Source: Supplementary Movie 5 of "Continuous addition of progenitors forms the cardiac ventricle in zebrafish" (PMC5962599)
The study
The authors made zebrafish reporter lines from a regulatory region of the cardiopharyngeal gene tbx1, and use live imaging, lineage tracing and FGF inhibition to study where heart progenitors lie and how they behave as the heart forms.

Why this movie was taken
To look closely at the arterial pole of the forming heart tube. A live tbx1:EGFP;myl7:DsRed2 double-transgenic embryo, with no stated treatment, was filmed by lightsheet. Green is tbx1:EGFP, which is not heart-specific. Magenta is myl7:DsRed2, a cardiomyocyte reporter; DsRed2 folds slowly, so in this period it separates earlier- from later-differentiating cardiomyocytes. Single panel: maximum intensity projection, dorsal view of the anterior region, anterior to the top. The text gives 18 to 30 hpf (supplement: 18 somites to 30 hpf). Stacks are stated as about every 2.8 min, but 100 frames at that interval would not fill this period, so the frame interval is uncertain. Scale bar, in the first frame, 100 µm. The white diagonal line is not explained.

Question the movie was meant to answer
Where and when does each reporter appear, and how do the cells carrying them move relative to each other over time?

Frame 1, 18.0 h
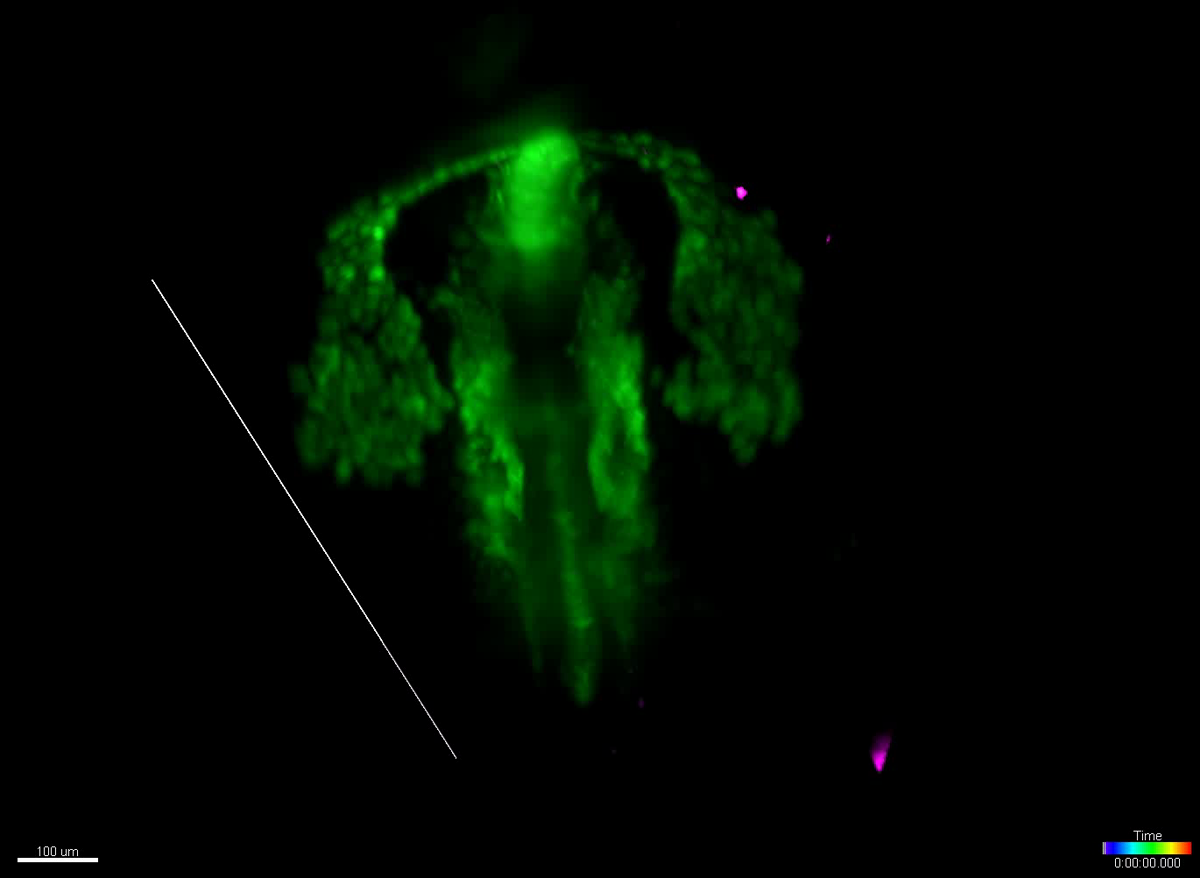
The zebrafish heart is built from left and right fields of anterior lateral plate mesoderm, which converge on the midline, fuse and extend as a tube. In zebrafish generally, early-differentiating cardiomyocytes form the first tube, and later-differentiating progenitors are added at its poles. The arterial pole will become the outflow end of the ventricle. This movie asks where tbx1 reporter cells lie relative to that growing end and whether some later enter it. Because DsRed2 matures slowly, myl7:DsRed2 should mark older cardiomyocytes first, so EGFP-positive cells beside them could include newer recruits.

At 18 h, tbx1:EGFP already marks several tissues. Paired bands flanking the midline probably combine pharyngeal mesoderm and endoderm, including heart progenitors; ring-like outlines within them may be otic vesicles or pharyngeal epithelium. The bright anterior midline mass is probably prechordal-derived, and the loosely packed cells arching around the head into two broad lateral sheets resemble spreading hatching gland, so most of this signal need not be cardiac.

No myl7:DsRed2 appears in a paired or midline heart pattern; the few isolated specks lie outside it. Cardiomyocyte differentiation may nonetheless have begun, since myl7 transcription precedes visible DsRed2 by hours. No heart tube can be identified yet.

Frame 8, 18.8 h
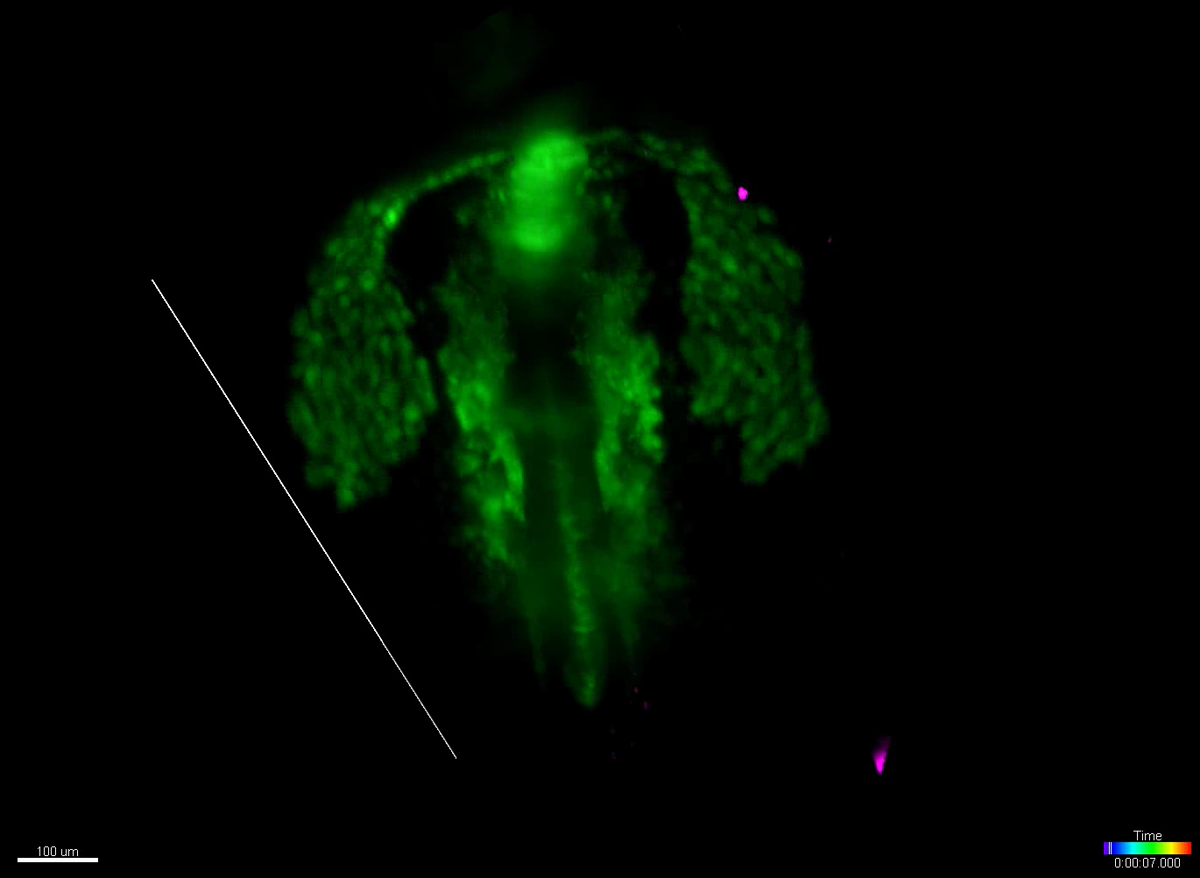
The presumed hatching gland is the most active tissue: its tbx1:EGFP cells keep spreading outward and backward over the yolk. The trailing margins of both lateral sheets extend roughly 25–30 µm posteriorly, while their inner edges draw away from the axial bands. The outward spread is uneven, about 30 µm on the embryo's right but only about 5 µm on the left. Within the sheets, cells become easier to tell apart, with clearer gaps between them. This looks like collective migration of loosely attached cells, supporting the earlier identification, although yolk-surface stretching or head growth could contribute.

The paired axial bands behave differently. Their inner edges change little, but the outer edge of the embryo's right-hand band moves out by about 20 µm and becomes knobbly with rounded cells, probably pharyngeal cells rearranging locally. A faint EGFP bridge between the bands was already present, so it is not evidence of new midline fusion.

Still no myl7:DsRed2 heart pattern appears, and the isolated specks stay put. Heart-field fusion may be occurring, but without mature DsRed2 it cannot be separated from the overlying EGFP tissues.

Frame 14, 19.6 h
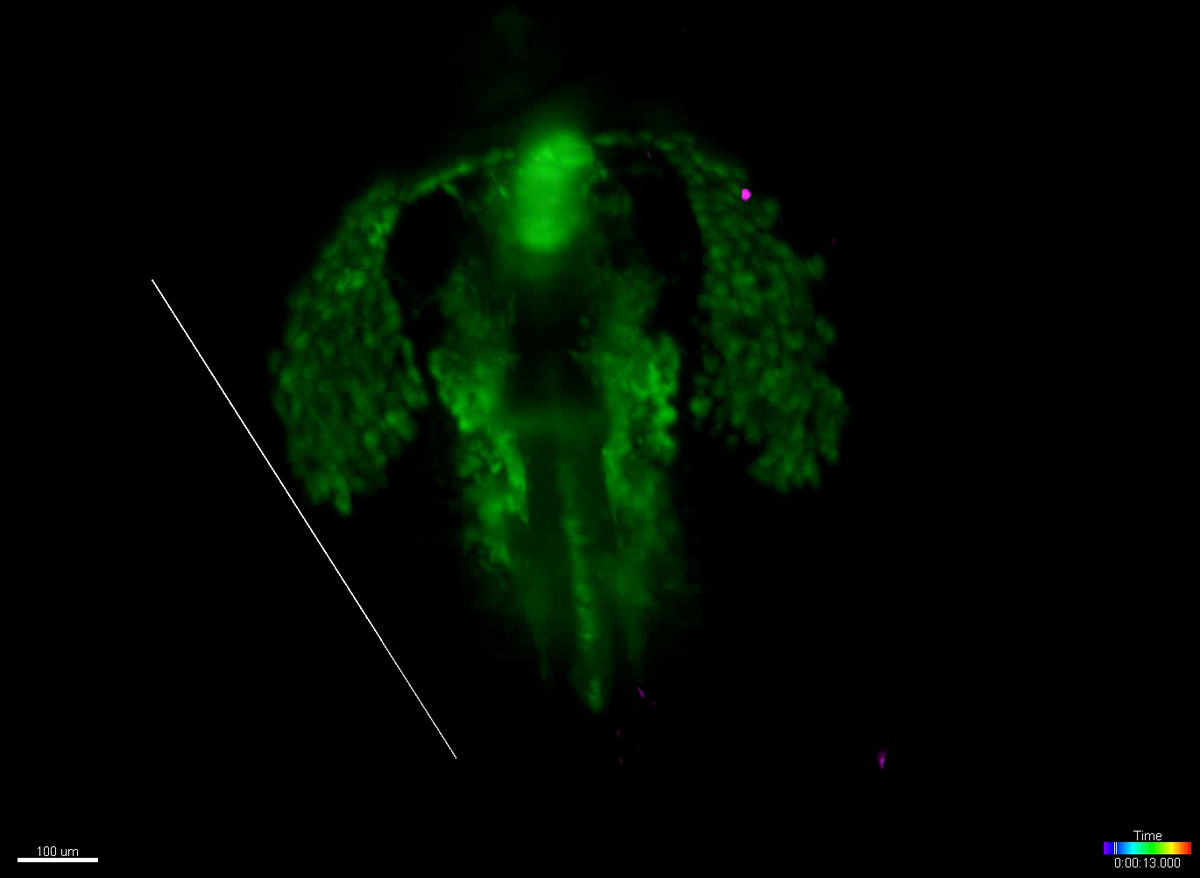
The presumed hatching gland keeps dispersing, but its movement is now mainly outward. Both outer margins advance about 20 µm from the midline while the trailing margins gain only around 10 µm. On the embryo's right, the sheet loosens most: its cells look rounder and more separated, its edges become ragged, and single cells stand apart at its inner rear corner. Weakening cell-cell adhesion during migration could explain this, though stretching over the yolk remains possible.

The paired axial bands change unequally. On the left, the outer edge moves out about 10 µm while the inner edge holds. On the right, the outer edge moves out about 25 µm and the inner edge follows by about 12 µm, so that band both shifts sideways and widens. This probably reflects pharyngeal tissue expanding or rearranging laterally, perhaps early pouch or arch formation, with head growth contributing. A short EGFP-positive point now projects from each band toward the midline. Farther back, the bridge between the bands sharpens from a diffuse zone into a narrower transverse strip, but its tissue identity and depth are unresolved.

No myl7:DsRed2 heart pattern has appeared, so no EGFP cells can yet be placed relative to differentiated cardiomyocytes. The posterior off-heart speck dims, consistent with it not being developing myocardium.

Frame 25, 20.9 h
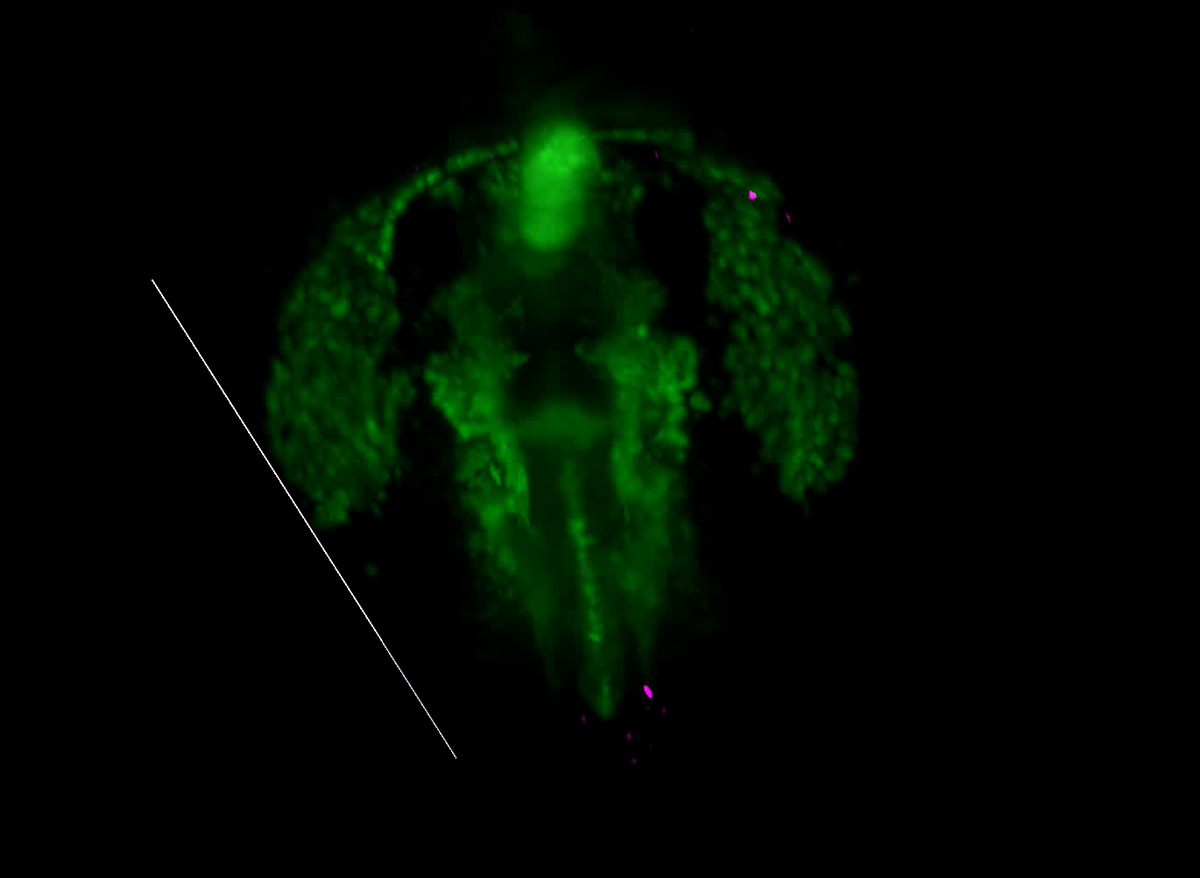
The midline tissue behind the bright anterior mass is now reshaping. The tbx1:EGFP bridge between the bands brightens by about a quarter while the bands themselves dim, and its front edge changes from nearly straight to a shallow forward arch. Cells gathering at the midline could cause this, as when heart fields converge; in zebrafish generally the fields fuse there into a cardiac cone. Folding pharyngeal endoderm could look the same in projection.

Ahead of the bridge, the point on the left band lengthens toward the midline by about 12 µm, while its right-hand counterpart does not advance. The dark midline space is therefore framed in front and behind, but it is not clearly closing from the front. The right band moves outward again, its outer edge by about 20 µm and its inner edge by about half that.

The presumed hatching gland slows, its outer and trailing edges advancing at most about 15 µm, while its inner edges retreat from the axis. On the right, a few cells from its inner rear corner stay behind, now beside the axial band, which fits weakly adherent migrating cells.

One myl7:DsRed2 speck behind the bands brightens, but no heart pattern has appeared, so cardiac fusion remains a guess.

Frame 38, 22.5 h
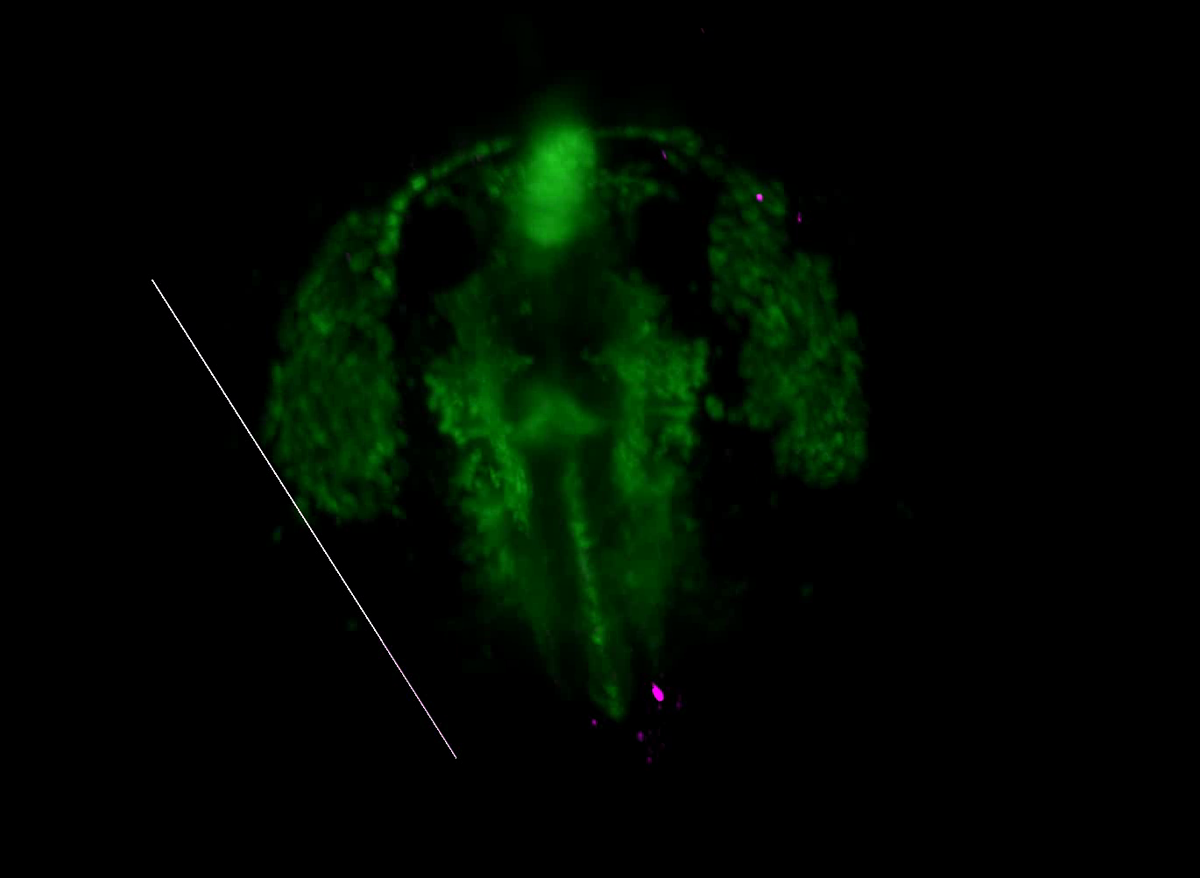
The midline tbx1:EGFP bridge is now the most active part of the axial tissue. It bows steadily forward, turning its shallow arch into a steep chevron whose crest advances about 15 µm and narrows the dark midline space from behind. The chevron is already uneven, with a steeper, brighter left limb. The points in front of that space do not close in: the left one creeps forward by less than 10 µm and the right one draws back slightly, so the space is closing from behind only. Fused heart-field mesoderm starting to reshape into a cone or tube could produce this bowing, but so could foregut endoderm folding at another depth.

In the embryo's right band, short transverse clefts become clearer, probably early pharyngeal segmentation into pouches and arches. The bands' overall width changes little.

The presumed hatching gland largely stops spreading. Its trailing margins become blunt and pull slightly forward while its outer edges barely move, consistent with its cells settling after migration. On the right, a stray cell remains near the axial band.

The posterior myl7:DsRed2 speck enlarges, but no heart pattern appears, so the bridge's cardiac identity remains a guess.

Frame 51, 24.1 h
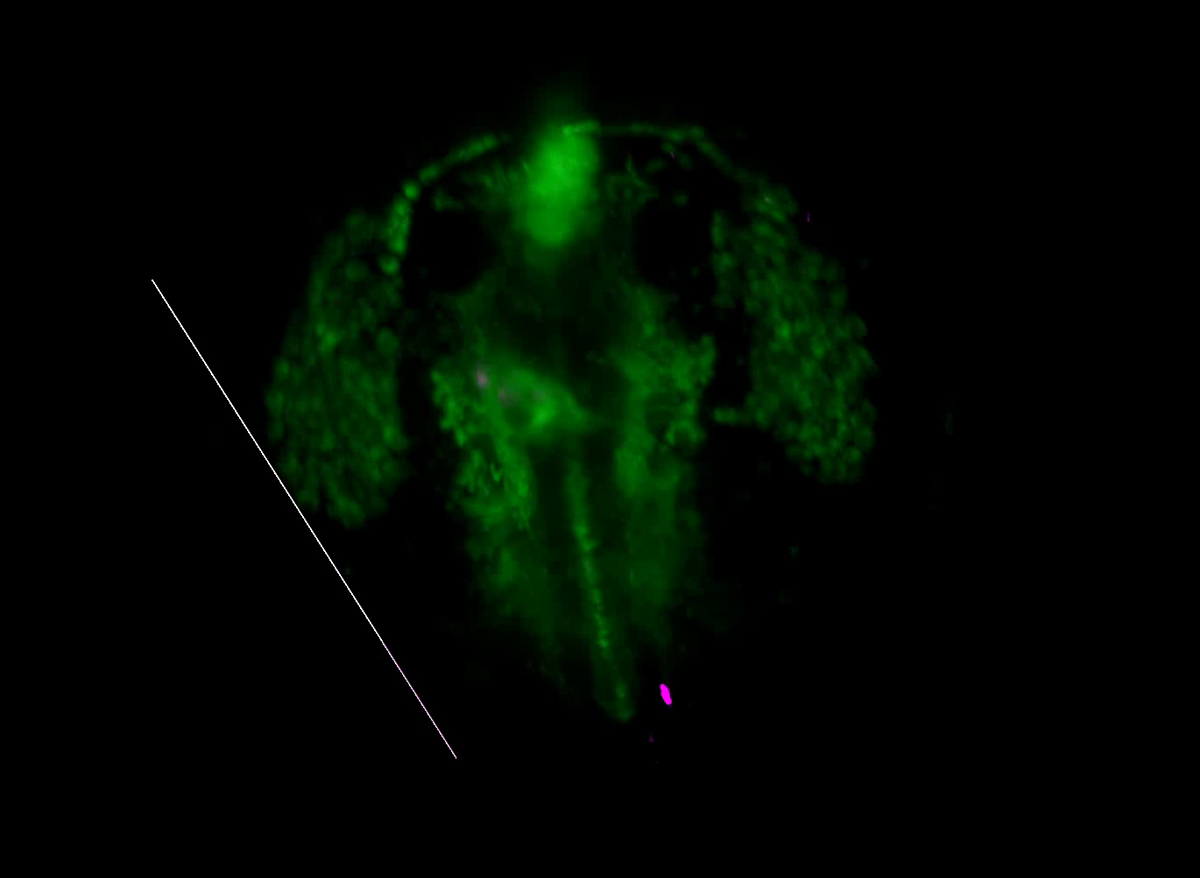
The heart tube now becomes identifiable. The midline tbx1:EGFP chevron loses its symmetry: its forward tip gives way to an oblique limb running left and slightly forward, while its other end stays near the midline. Faint myl7:DsRed2 appears along this limb from about 23.2 h, in three places at nearly the same time: beside the left axial band, midway, and next to the EGFP-bright midline end. The leftmost spot then brightens fastest. This makes cardiac mesoderm a better reading of the bridge than foregut alone, although overlying endoderm may still contribute EGFP.

The leftward tilt fits cardiac jogging, in which cells of the zebrafish cardiac cone move left and forward, faster on the left side (PMC12539208), so the venous end leads left. DsRed2 is strongest at that left end, while EGFP is brightest at the midline end, which also brightens as the limb forms. The midline end is therefore probably arterial, with younger cardiomyocytes whose DsRed2 has not matured. A dim gap between the EGFP-bright end and the left band could be lumen, space outside the tube, or heart wall with little EGFP. Overlap in projection cannot prove co-expression, and this frame does not show cells being added.

The presumed hatching gland barely spreads. The posterior DsRed2 speck remains outside the heart.

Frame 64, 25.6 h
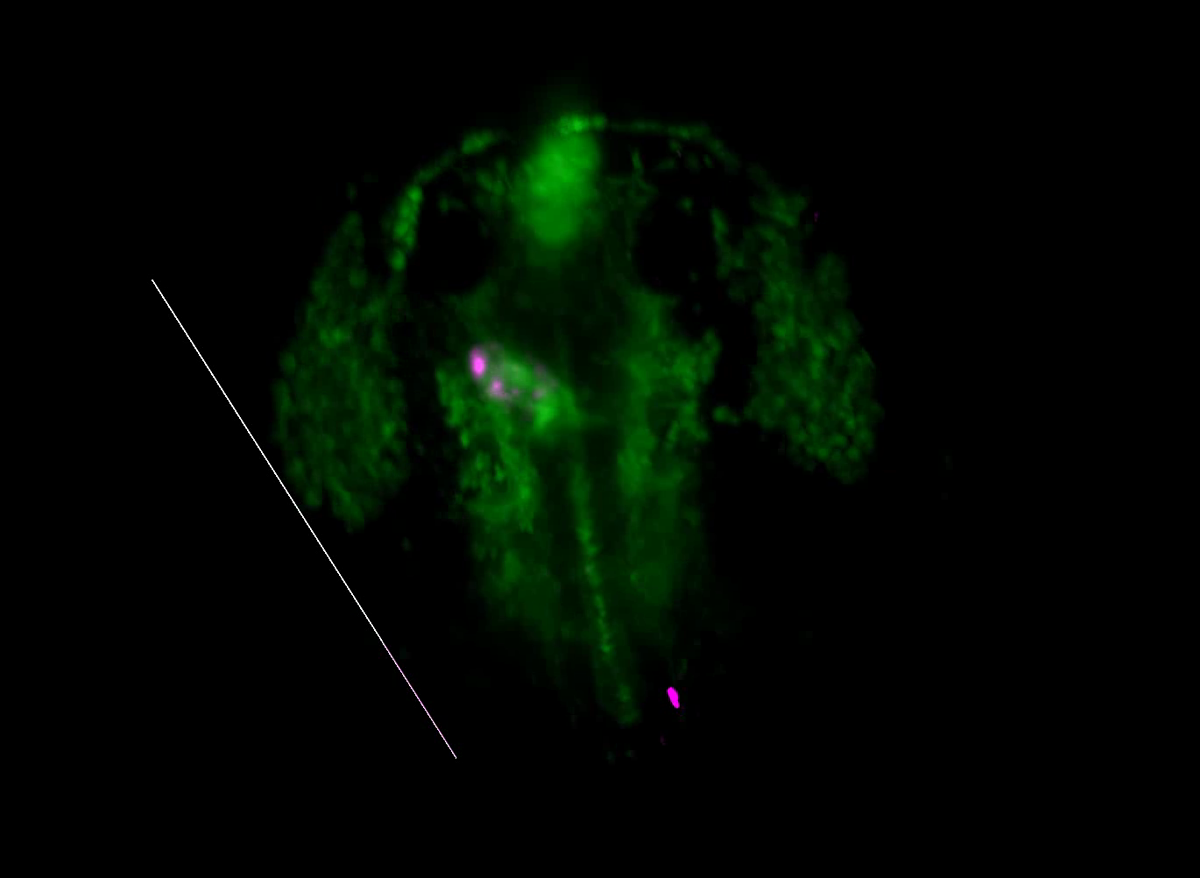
Differentiated cardiomyocytes become easier to see along the heart tube. myl7:DsRed2 brightens fastest at the left, presumed venous end. From about 24.5 h separate patches strengthen closer to the midline, where the signal was first only just detectable, and by 25.6 h they flank a tbx1:EGFP-rich middle. The patches are cell-sized, roughly 12–15 µm across, and largely keep their spacing as they brighten, so slow DsRed2 maturation in cells already in the tube explains this better than DsRed2 cells migrating along it. The patchiness may reflect uneven differentiation or mosaic reporter expression.

The midline end, probably the arterial pole, shows little DsRed2, and its EGFP rises by about 15% while the pharyngeal bands stay level. The rise could come from more reporter per cell, more reporter cells gathering there, or tissue moving into clearer view. It strengthens the idea that these cells differentiate later, but recruitment into the tube is still not visible.

The left end moves forward by almost 20 µm while the midline end stays put, so the tube steepens by about 5° and lengthens from about 88 to 102 µm, consistent with continued jogging. The EGFP strand from the midline end toward the right band becomes thinner and fainter but can still be traced. The pharyngeal bands and presumed hatching gland change little.

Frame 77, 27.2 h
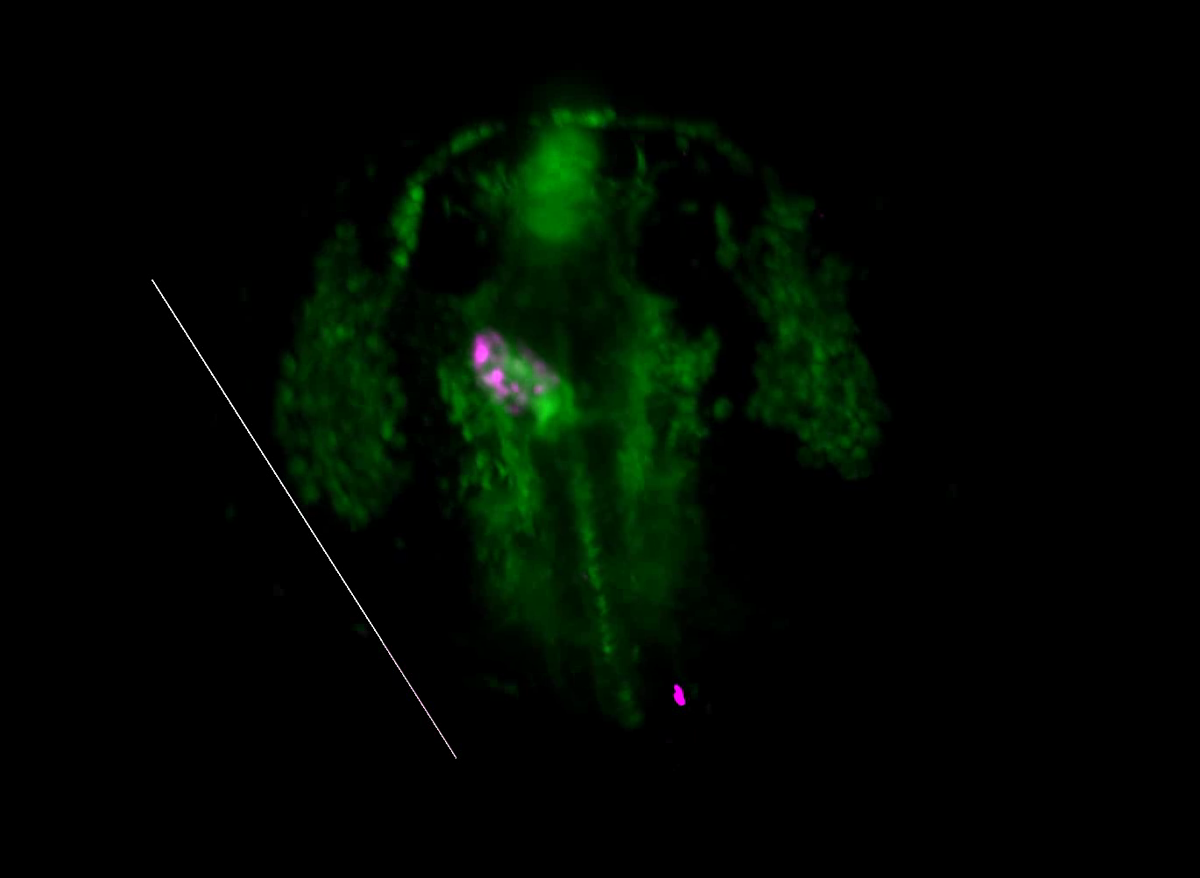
The heart tube's cardiomyocytes keep maturing, and their wall becomes easier to trace. At the left, presumed venous end, myl7:DsRed2 steadily spreads from one bright patch into a ring around a darker centre, which fits myocardium surrounding a lumen. Weaker DsRed2 fills in along both sides toward the midline, flanking a tbx1:EGFP-rich middle that may be roof or floor cells with less mature DsRed2. On the rear side, a cell-sized patch appears within the dim gap beside the left band while EGFP there stays low. At least part of that gap therefore lies over differentiating heart wall that carries little EGFP.

The arterial pole becomes still more EGFP-rich, by roughly another 15%, with little DsRed2. Its cells lag even as the neighbouring wall brightens, so this is probably a real difference in differentiation timing rather than weak detection. Individual cells entering the tube still cannot be followed.

The DsRed2 patches shift forward together, about 15 µm at the left end and about 5 µm near the midline, so the tube pivots about its arterial end by roughly 5°, as in late jogging. A faint EGFP strand still reaches the right band, so the arterial end has not visibly separated from neighbouring tissue there. The pharyngeal bands and presumed hatching gland barely change.

